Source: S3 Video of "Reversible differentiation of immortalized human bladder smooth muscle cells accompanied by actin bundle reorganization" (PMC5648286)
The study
The authors made the line, called hBS11, from primary human bladder smooth muscle cells by adding human telomerase, a mutant CDK4 and cyclin D1. They study its growth, its differentiation in culture and its smooth muscle functions.

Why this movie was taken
It is part of the functional tests of cells kept in differentiation medium (pmDM), here for 12 days. The cells were preloaded with Fluo-4 AM, a dye that becomes brighter when intracellular calcium rises, and then given carbachol (1 mM), a cholinergic receptor agonist, in an isotonic Krebs-Ringer solution containing calcium. Single-channel epifluorescence time-lapse, shown in grey, one panel. Frames are 5 s apart for 5 min (60 frames), and the sequence begins with the addition of carbachol. The file is very small (68 by 51 pixels), with no clock or scale bar in the frames shown.

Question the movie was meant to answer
Does the Fluo-4 signal in these cells change after carbachol is added, and if so, when, where and with what time course?

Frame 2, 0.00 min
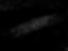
A bladder smooth muscle cell at rest keeps its cytosolic calcium low, around 100 nM in other smooth muscle, by pumping it out across the plasma membrane and into the sarcoplasmic reticulum. This hBS11 cell is probably near that state: it is elongated, as expected for smooth muscle after 12 days in differentiation medium, and its Fluo-4 signal is dim along its whole length. The midregion is slightly brighter, probably because the cell is thicker around the nucleus or has trapped more dye there; with a single-wavelength dye, that need not mean more calcium. Parts of other cells at the edges of the field are fainter still.

In bladder muscle, acetylcholine from parasympathetic nerves acts on muscarinic receptors. M3 receptors couple through Gq to phospholipase C, and the resulting IP3 releases stored calcium, while calcium entry through membrane channels can add to or sustain the rise. Calcium–calmodulin then activates myosin light chain kinase, and the cell contracts. Carbachol, which resists cholinesterase, tests whether the immortalized cells keep a working receptor-to-calcium pathway. Because the bath contains calcium, a rise alone would not separate release from entry. The drug goes in as the sequence begins and the file's first frame is blank, so this image may come about 5 s after addition. It is the nearest thing to a baseline, but a response that has just begun cannot be excluded.

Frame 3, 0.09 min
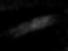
The cell's cytosolic calcium has probably begun to rise, within about 5 s of the first image and so within seconds of carbachol addition. Fluo-4 brightens by about half through the midregion and into the adjoining half of the cell, and by about a third in the opposite, tapering half. A lag of seconds fits a receptor pathway in which Gq, phospholipase C and IP3 must act before the stores open, but early entry through membrane channels would fit too.

The uneven gain could mean that release starts near the nucleus, where sarcoplasmic reticulum may be dense. It could equally reflect the thicker, more dye-rich region rising more clearly above the background for the same calcium change. At 5 s per frame, a wave crossing the cell could also be missed.

The neighbours show no comparable rise, which argues against a field-wide lighting change. The cell has not visibly shortened. With one modest step and no pre-drug record, a focus shift or mechanical effect of adding the drug remains possible.

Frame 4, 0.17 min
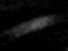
Calcium is still rising, and the rise now involves more of the cell. Fluo-4 brightens again through the midregion and also in the half that had lagged, where the thin tapering end now stands out from the background. A second step in the same direction makes chance flicker a weaker explanation for the first, and the neighbours still do not brighten.

The later gain in the lagging half fits calcium release spreading from the midregion, with IP3 diffusing and released calcium sensitizing nearby IP3 receptors. Entry along the whole membrane could look similar if the thinner end simply took longer to become visible. Smooth muscle calcium waves often travel tens of micrometres per second, so frames 5 s apart cannot establish a wave front here.

The rise is gradual so far, perhaps because carbachol is still mixing in or IP3 is still building up. The cell shows no clear shortening; its more visible tip probably reflects brighter dye, not elongation.

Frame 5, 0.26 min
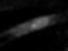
The cell's cytosolic calcium keeps climbing about 15 s after carbachol, so release or entry still outpaces removal by the pumps. Fluo-4 brightens for a third step running, in the midregion and along the half that lagged. That half's thin tip can be followed farther, and a second faint process nearby, from this cell or a neighbour, is now just visible. The neighbours' bodies change little by comparison, so uneven illumination is an unlikely cause.

The largest gain is a compact spot at the edge of the midregion, already among its brightest places one frame earlier. Sarcoplasmic reticulum packed beside the nucleus could release calcium strongly there, but dye trapped in an organelle, or locally thicker cytoplasm, would also stand out. A single calcium puff is a poor explanation by itself, since puffs in other cells last well under a second. The cell still shows no clear shortening, so the frames show a calcium signal without evident contraction.

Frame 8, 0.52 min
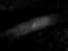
The cell's cytosolic calcium has passed its peak and is now falling, so removal outpaces release and entry. Fluo-4 holds a plateau from about 15 to 20 s after carbachol, then dims along the whole cell, slightly at first and more clearly by about 31 s. Photobleaching would not produce the preceding rise, though a focus change could contribute.

A very dim neighbouring area alongside the cell's flank, toward the end opposite the tapering half, brightens from about 26 s while this cell dims. That opposite trend argues against a lighting change. It may be a neighbouring cell starting a delayed calcium rise, but only two faint frames show it so far.

No washout is described, so carbachol is probably still present. A fall under continued agonist fits a transient dominated by store release: stores partly empty and IP3 receptors inactivate while SERCA and plasma membrane pumps clear calcium. Receptor desensitization could add to it, and the movie cannot separate these.

The compact spot stays in place and dims less than its surroundings, which favours trapped dye or local structure over a special release site. The thin tip and second process fade from view, but with the main body little changed, lower Fluo-4 explains this as well as retraction would.

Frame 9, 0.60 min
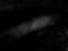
The cell is still clearing calcium from its cytosol, about 36 s after carbachol. Fluo-4 drops again in the midregion and in the half that lagged on the way up, by a clear step within 5 s, so removal still outpaces supply. Parts of the field outside the cell, including the bright patch at its margin, stay about as bright, which argues against a drop in illumination.

Fluo-4 falls along the whole cell, as expected if SERCA and plasma membrane pumps work throughout it while release wanes. Any calcium entry is too small at this point to hold the level up, though it could still sustain a low plateau or refill the stores.

The compact spot now loses brightness and contrast too, which weakens my earlier case for trapped, calcium-insensitive dye: part of its signal probably follows calcium, although slight defocus could also blur it. The cell's outline shows no clear shortening.

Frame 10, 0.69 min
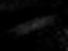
The cell is now deep in its recovery, about 41 s after carbachol, and calcium removal still clearly exceeds any release or entry. Fluo-4 takes another large step down within 5 s, steepest in the midregion and smaller in the half that lagged, so the two halves now look nearly alike. The midregion had gained most, so a larger absolute fall there is expected if pumps clear calcium throughout; it need not mean faster pumping.

The neighbouring area alongside the flank does the opposite. It has stayed raised for several frames and is now at its brightest so far, several times its starting level though still very dim. A delayed calcium rise in an adjacent cell is the likely reading, because the neighbour on the other side barely changes. Carbachol could act on that cell directly with a longer lag, or a signal could pass from this one: cultured human bladder muscle cells are coupled by gap junctions (PMC3107230). The frames cannot separate these.

The fall has not yet levelled off into a raised plateau, so sustained calcium entry is probably modest so far, despite calcium in the bath. The compact spot fades further but remains faintly brighter than its surroundings, which fits a calcium-dependent signal on top of local thickness or extra dye. The dimming blurs the cell's ends, so the frames cannot show whether it shortened.

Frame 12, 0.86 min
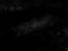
The cell has cleared most of its calcium load by about 52 s after carbachol, and Fluo-4 is now dim along its whole length. The steps down are smaller than the one just before 0.69 min, as expected when pumps slow with falling calcium and the level nears rest, although a small residual leak or entry could also slow the fall. No raised plateau is evident yet, so entry through the plasma membrane, if it continues, is roughly matched or exceeded by extrusion and SERCA uptake.

The compact spot loses its distinctness and then returns as a weak, broader brightness in the midregion. At this signal level compression redraws faint detail, so this is not evidence of renewed release.

Two small areas in the neighbouring cell material beyond the tapering half brighten in the latest frame only. A delayed response there is possible, but one faint step does not establish it. Shortening still cannot be judged, because the cell's ends merge with the background.

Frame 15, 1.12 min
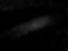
The cell's cytosolic calcium is rising again about 67 s after the sequence began, so release or entry once more exceeds removal. Fluo-4 brightens stepwise from about 57 s, first mainly in the midregion and then along most of the cell, with the clearest gain in the latest frame. The earlier fall was therefore a trough, not a final return to rest.

With carbachol probably still present, a second rise fits the start of an oscillation: SERCA refills the stores, IP3 receptors recover from inactivation, and continuing IP3 reopens them. In airway smooth muscle, agonist-induced oscillations arise from such cycles of release and uptake by the sarcoplasmic reticulum (PMC1459146). Calcium entry could contribute or explain it alone, and one renewed rise does not establish a rhythm.

The neighbouring area alongside the flank has meanwhile fallen back to its dim starting level, so its signal was a single transient that lagged this cell's first one by about 20 to 25 s. The two small areas in the neighbour on the other side stayed bright for two frames and also faded, too briefly to interpret. These opposite trends argue against brighter illumination, though not a focus shift. The brighter spot reappears in about the same place, so a fixed local structure or dye-rich region is likely. The recovering outline shows no clear shortening.

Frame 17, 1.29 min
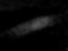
The cell's second calcium rise is still under way about 77 s after the sequence began, so release or entry continues to outpace removal. Fluo-4 steps up at 72 s and again at 77 s, most strongly in the midregion but also along the tapering half, where the thin processes at the tip become easier to see. The neighbouring cell material does not brighten in step, which leaves a field-wide lighting change unlikely.

The rise has now lasted about 20 s, far too long for a single local calcium puff. Refilled stores releasing again under continuing IP3 would fit, as would a growing contribution from store-operated or receptor-operated entry; a turn downward would favour oscillation, a sustained level would favour entry.

The compact spot is distinct at 72 s, then merges into a broad bright midregion, as expected if calcium rises throughout the thick part of the cell, possibly including the nucleus. The cell shows no clear shortening.

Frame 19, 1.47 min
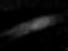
The cell's second calcium rise has not peaked by about 88 s, so release or entry still exceeds removal. At 83 s Fluo-4 gains proportionally more in the tapering half (nearly a fifth) than in the midregion (about a tenth); at 88 s the midregion takes the larger step, while the neighbours stay nearly constant apart from one faint spot. The two regions are therefore climbing almost together, with no steady spread from the midregion outward. This rise has taken about 30 s, against 15 to 20 s for the first. A slower climb would fit partly refilled stores, partly desensitized receptors or a growing entry current; it leaves oscillation and sustained entry both open.

The brightest region is now an oval with a fairly definite edge, possibly the nucleus and the cytoplasm around it, since calcium enters nuclei readily and Fluo-4 often reads brighter there. The compact spot returns at its old place, again favouring a fixed structure.

The tapering half now shows two processes that brighten with the cell and look continuous with it, so the second probably belongs to this cell, though an overlapping neighbour remains possible. Their emergence reflects brighter dye, and no shortening is evident.

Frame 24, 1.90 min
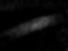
The cell's second calcium rise has peaked and turned downward, so removal again exceeds supply. Fluo-4 crests at about 93 to 98 s in the midregion and the tapering half alike, then dims through 114 s along the whole cell, while the neighbours show no matching loss. The downturn favours oscillation over steadily growing entry. The two crests are roughly 75 to 80 s apart, but two do not make a rhythm, and entry could still refill the stores between them.

By 114 s the oval and the tapering half have each lost about a third of their rise, so calcium is falling together along the cell within the 5 s frame spacing. If the oval contains the nucleus, its calcium follows the cytosol closely, as in hippocampal neurons, where somatic calcium signals cross the nuclear envelope freely (PMC1950097). The oval stays brightest because it started brightest, which thickness or extra dye would explain.

This decline is so far gentler than the first, perhaps because some release or entry continues. The dim area alongside the flank brightens slightly again after this crest, too weakly to call a second delayed response. The compact spot persists in place, and no clear shortening is visible.

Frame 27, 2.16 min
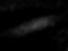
The cell is still clearing calcium about 130 s after the sequence began, but more slowly than after the first peak. Fluo-4 falls in small steps along the whole cell, while the neighbouring material shows no matching loss. About 32 s past its second crest the midregion still stands well clear of its surroundings; at a similar delay after the first peak, the cell was dim along its whole length.

Since the pumps cleared the first load quickly, a likely reason for the slower fall is that supply has not shut off: some IP3-driven release may continue, or store-operated entry may now be larger after two rounds of release. Slower pumping would look the same, and bleaching could add slightly to the dimming.

The midregion loses most in absolute terms, but the oval and the tapering half each still hold a little over 40% of their second rise. The cell is therefore clearing calcium at the same pace along its length, and the oval fades only because it had more signal to lose. The tapering processes fade too, so shortening cannot be judged.

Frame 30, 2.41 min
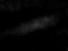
The cell is still slowly clearing calcium about 145 s after carbachol, and no third rise has begun. Fluo-4 falls by small steps along the whole cell, most in the midregion, whose oval has lost its edge and now stands only slightly above the tapering half. Removal therefore still slightly exceeds whatever supply remains.

The timing bears on the oscillation idea. A cycle as long as the 75 to 80 s between crests would have turned upward at about 135 s, yet the level is still falling. A regular rhythm is now less likely, though a lengthening one remains possible: stores that refill slowly, falling IP3 or receptor desensitization would each delay the next release. Continuing entry could explain the slow decline, but so could weaker pumping.

The compact spot is distinct at 134 s, then blurs into the midregion. A faint second patch near the far end of the oval appears only in the latest frame, too weak to call local release. The cell's dim ends give no clear sign of shortening.

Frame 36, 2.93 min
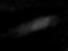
The cell has begun a third calcium rise, so release or entry again exceeds removal. Fluo-4 reaches a shallow trough at about 150 to 160 s after carbachol, then climbs in three clear steps from about 165 to 176 s, with no crest yet. The neighbours do not brighten in step.

This revives the oscillation, in a lengthening form: the second rise began about 57 s into the record, and the third about 105 s after that. Slower store refilling, less IP3 or partial receptor desensitization could each delay release. Steadily growing entry alone explains repeated falls and rises poorly, although entry may refill the stores.

The oval regains its definite edge in the same place and gains proportionally more than the tapering half, by over 80% against about 50%, whose processes only faintly reappear. Greater thickness would scale both the resting and the raised signal, so it does not easily explain this difference. Release probably starts in or near the midregion this time and has yet to spread fully along the tapering half, or the nucleus there reads brighter; two steps at 5 s per frame cannot show a wave front. No clear shortening accompanies the rise.

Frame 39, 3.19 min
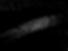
The cell's third calcium rise is levelling off in the midregion but still gaining in the tapering half, so supply and removal are now nearly balanced around the oval. Fluo-4 there makes one more small gain by about 181 s, then holds nearly steady through 191 s. The tapering half keeps brightening overall and its two processes re-emerge, while the neighbours show no matching rise.

The midregion leads this rise by roughly one frame, 5 to 7 s, even when each part is scaled to its own range. That fits release spreading outward from near the nucleus, and is not just the thinner half taking longer to become visible. The second rise showed no such lead, so the starting place may vary from cycle to cycle; with 5 s frames the difference is only just resolved.

Crest to crest, this cycle is at least about 85 s, against 75 to 80 s before, so any lengthening of that interval may be modest. Without a downturn, a sustained plateau supported by entry remains possible. The longer visible tip reflects brighter dye, and no clear shortening appears.

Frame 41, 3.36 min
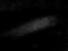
The cell's third calcium rise has crested and turned down, so removal again exceeds release and entry by about 202 s after the sequence began. Fluo-4 falls along the whole cell: the oval and the tapering half have each lost about a fifth to a quarter of their rise by 197 s and nearly half by 202 s. The neighbours show no matching loss.

This downturn argues against the entry-supported plateau left open at 3.19 min. Three crests under one agonist exposure make slow oscillation the best reading, with release, inactivation and store refilling probably repeating. The latest crest, near 181 to 191 s, came about 85 to 95 s after the second, so any lengthening from crest to crest is modest.

Although the midregion led this rise, it does not lag the fall. Pumps all along the cell would clear calcium together in this way, and a nucleus inside the oval would have to equilibrate with the cytosol within about one frame. The fall so far looks steeper than the second, which argues against pumps that are steadily failing. No clear shortening is visible.

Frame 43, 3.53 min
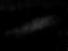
The cell is still clearing its third calcium load about 212 s after the sequence began, so removal continues to exceed release and entry. Fluo-4 in the oval and the tapering half steps down together at 207 s and again at 212 s, by which time each keeps only about a tenth of its third rise and the oval has lost its sharp edge. The neighbours show no comparable loss.

The common pace fits pumps working along the whole cell, with any nuclear calcium following the cytosol closely. The oval remains the brighter part by about the same ratio as before, so its extra signal probably reflects thickness or dye and not retained calcium.

Only 20 to 30 s past the crest, the cell is already close to its last trough. Clearance thus seems at least as fast as in the second cycle, so that slower decline probably reflected lingering supply more than weakened pumps. A small bright patch in the tapering half appears in one frame only, too little to call local release. The second process fades, but this probably reflects lower Fluo-4, not retraction.

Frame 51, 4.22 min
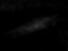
The cell finished clearing its third calcium load by about 217 s and has since held a flat, low level to about 253 s, with removal and supply in balance. Fluo-4 in the midregion stops falling some 25 to 30 s after the crest, much as in the first cycle and faster than in the second, and then varies only within flicker. The tapering half is flat too, while the neighbours show no matching trend.

The quiet period is new. The two earlier troughs turned upward within about 10 s, but this one has lasted about 35 s, so whatever triggers the next release is slower to recover. Incomplete store refilling, less IP3 or receptor desensitization would each do this. No fourth rise is established, but one is not overdue: the third began roughly 70 s after the second crest, and the cell is now 60 to 70 s past its third.

The compact spot sharpens at its old place in the latest frame. It did so near 134 s without an immediate rise, so it is not evidence of renewed release. No clear shortening is visible.

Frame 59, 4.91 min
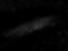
The cell stays at its low calcium level for most of this interval, with removal and supply balanced, and begins a fourth rise as the record nears its end. Fluo-4 is flat up to about 280 s, completing a quiet period of about 65 s, then climbs at 290 and 295 s. By 295 s the midregion is up by more than a quarter and the tapering half by about 60%, well outside the flicker of the quiet period. The dim area alongside the flank brightens at about the same time, but the neighbour on the other side does not, so a lighting change is unlikely, though a focus change could contribute.

At 85 to 95 s per cycle, a fourth crest was due by about 285 s, yet the rise is only now starting. The oscillation has therefore slowed, probably through receptor desensitization, falling IP3 or incomplete store refilling. This time the gain is proportionally larger in the tapering half, so release may not always start near the nucleus.

Overall, this one cell shows three complete calcium rises after carbachol, the first within seconds, and a fourth under way, with no clear shortening. Without a pre-drug or vehicle record, spontaneous activity cannot be excluded.

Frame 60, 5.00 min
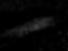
The cell's calcium is still in the early part of a fourth rise as the record ends, about 300 s after carbachol. Fluo-4 gains again in the midregion and more modestly along both halves, and the thin tapering end can be followed farther. This is the third step in the same direction since about 285 s. The neighbour on the other side hardly changes and the area alongside the flank does not climb further, so a lighting contribution is unlikely, though a small focus change remains possible.

The rises began near 0, 57, 160 and now roughly 285 s, so the cycle seems to be lengthening, as slower store refilling, falling IP3 or receptor desensitization would each produce. The latest step is largest around the compact spot's old place, but since the quiet period the tapering half has gained proportionally more, about 70% against nearly 50% in the midregion. That does not favour release confined to the region near the nucleus; it could begin along the tapering half or over much of the cell at once. Without a crest, the size of this rise is unknown, and no clear shortening is visible.

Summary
In bladder smooth muscle, carbachol acts on muscarinic receptors. In other work, M3 receptors drive Gq, phospholipase C and IP3, which releases stored calcium, while membrane channels can admit more. SERCA and plasma membrane pumps then clear it. In this elongated hBS11 cell, Fluo-4 starts dim, though above its later troughs, so the first image may already catch an early response. It brightens by about 5 s, slightly ahead in the midregion, and reaches a plateau at about 15 to 20 s. The cell clears most of this calcium by 52 s. A second rise begins near 57 s, crests at 93 to 98 s and declines slowly to about 150 to 160 s. A third crests at 181 to 191 s and is cleared by about 217 s. A quiet period of about 65 s follows, then a fourth rise begins near 285 s without cresting before the record ends. The best reading is slow oscillation with lengthening gaps, stores probably releasing and refilling under continuing agonist, as in airway smooth muscle (PMC1459146). A dim neighbouring area alongside the cell brightens later, from about 26 s, peaks at 41 to 47 s and fades by about 57 s. The cell shows no clear shortening.

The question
The movie answers partly. Fluo-4 does change in this cell: it rises from 0.00 min to about 0.26 to 0.34 min, falls through 0.86 min, then rises and falls twice more (second crest near 1.6 min, third near 3.0 to 3.2 min), with a new rise under way from about 4.75 min. The signal involves the whole cell and is brightest in the midregion, largely because that part is brighter at all times; midregion and tapering half fall together in every cycle. Neighbours do not follow it in step, which argues against a lighting change, but one beside the flank probably shows its own delayed transient. The timing fits a carbachol response. However, there is no pre-drug or vehicle record, so spontaneous activity or a disturbance from adding the drug remains possible. One cell cannot show how common the response is, although in the companion carbachol movie several cells also show repeated rises at different times.

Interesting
First, the calcium rises repeat at growing intervals (starts near 0, 57, 160 and 285 s), and the third crest is about 30% dimmer than the second. Desensitization, less IP3 or incomplete refilling could explain both. I am confident of the repeats and fairly confident of the slowing. I am less sure of the weakening, because a faint neighbour also loses about a quarter of its signal between those crests, so bleaching or focus could account for much of it. Longer recordings with a ratiometric dye, calcium-free bath, SERCA block and atropine would test this.

Second, the neighbouring area brightens about 20 to 25 s after this cell crests. The adjacent cell may have responded to carbachol with a longer lag, or a signal may have passed between them; cultured human bladder muscle cells are coupled by gap junctions (PMC3107230). My confidence that it is a real delayed rise is moderate, and low for transmission. A wider field, with and without a gap junction blocker, would decide.

Third, calcium rises without clear shortening. Attachment may hold the cell's length while tension rises, or these brief rises may be too small to drive visible contraction. Wholly immature contractile machinery is less likely, since actin bundles retract in some day-12 hBS11 cells given a calcium ionophore in another movie of this study. Confidence is low at this resolution. Traction force or gel contraction assays, with myosin light chain phosphorylation, would test it.

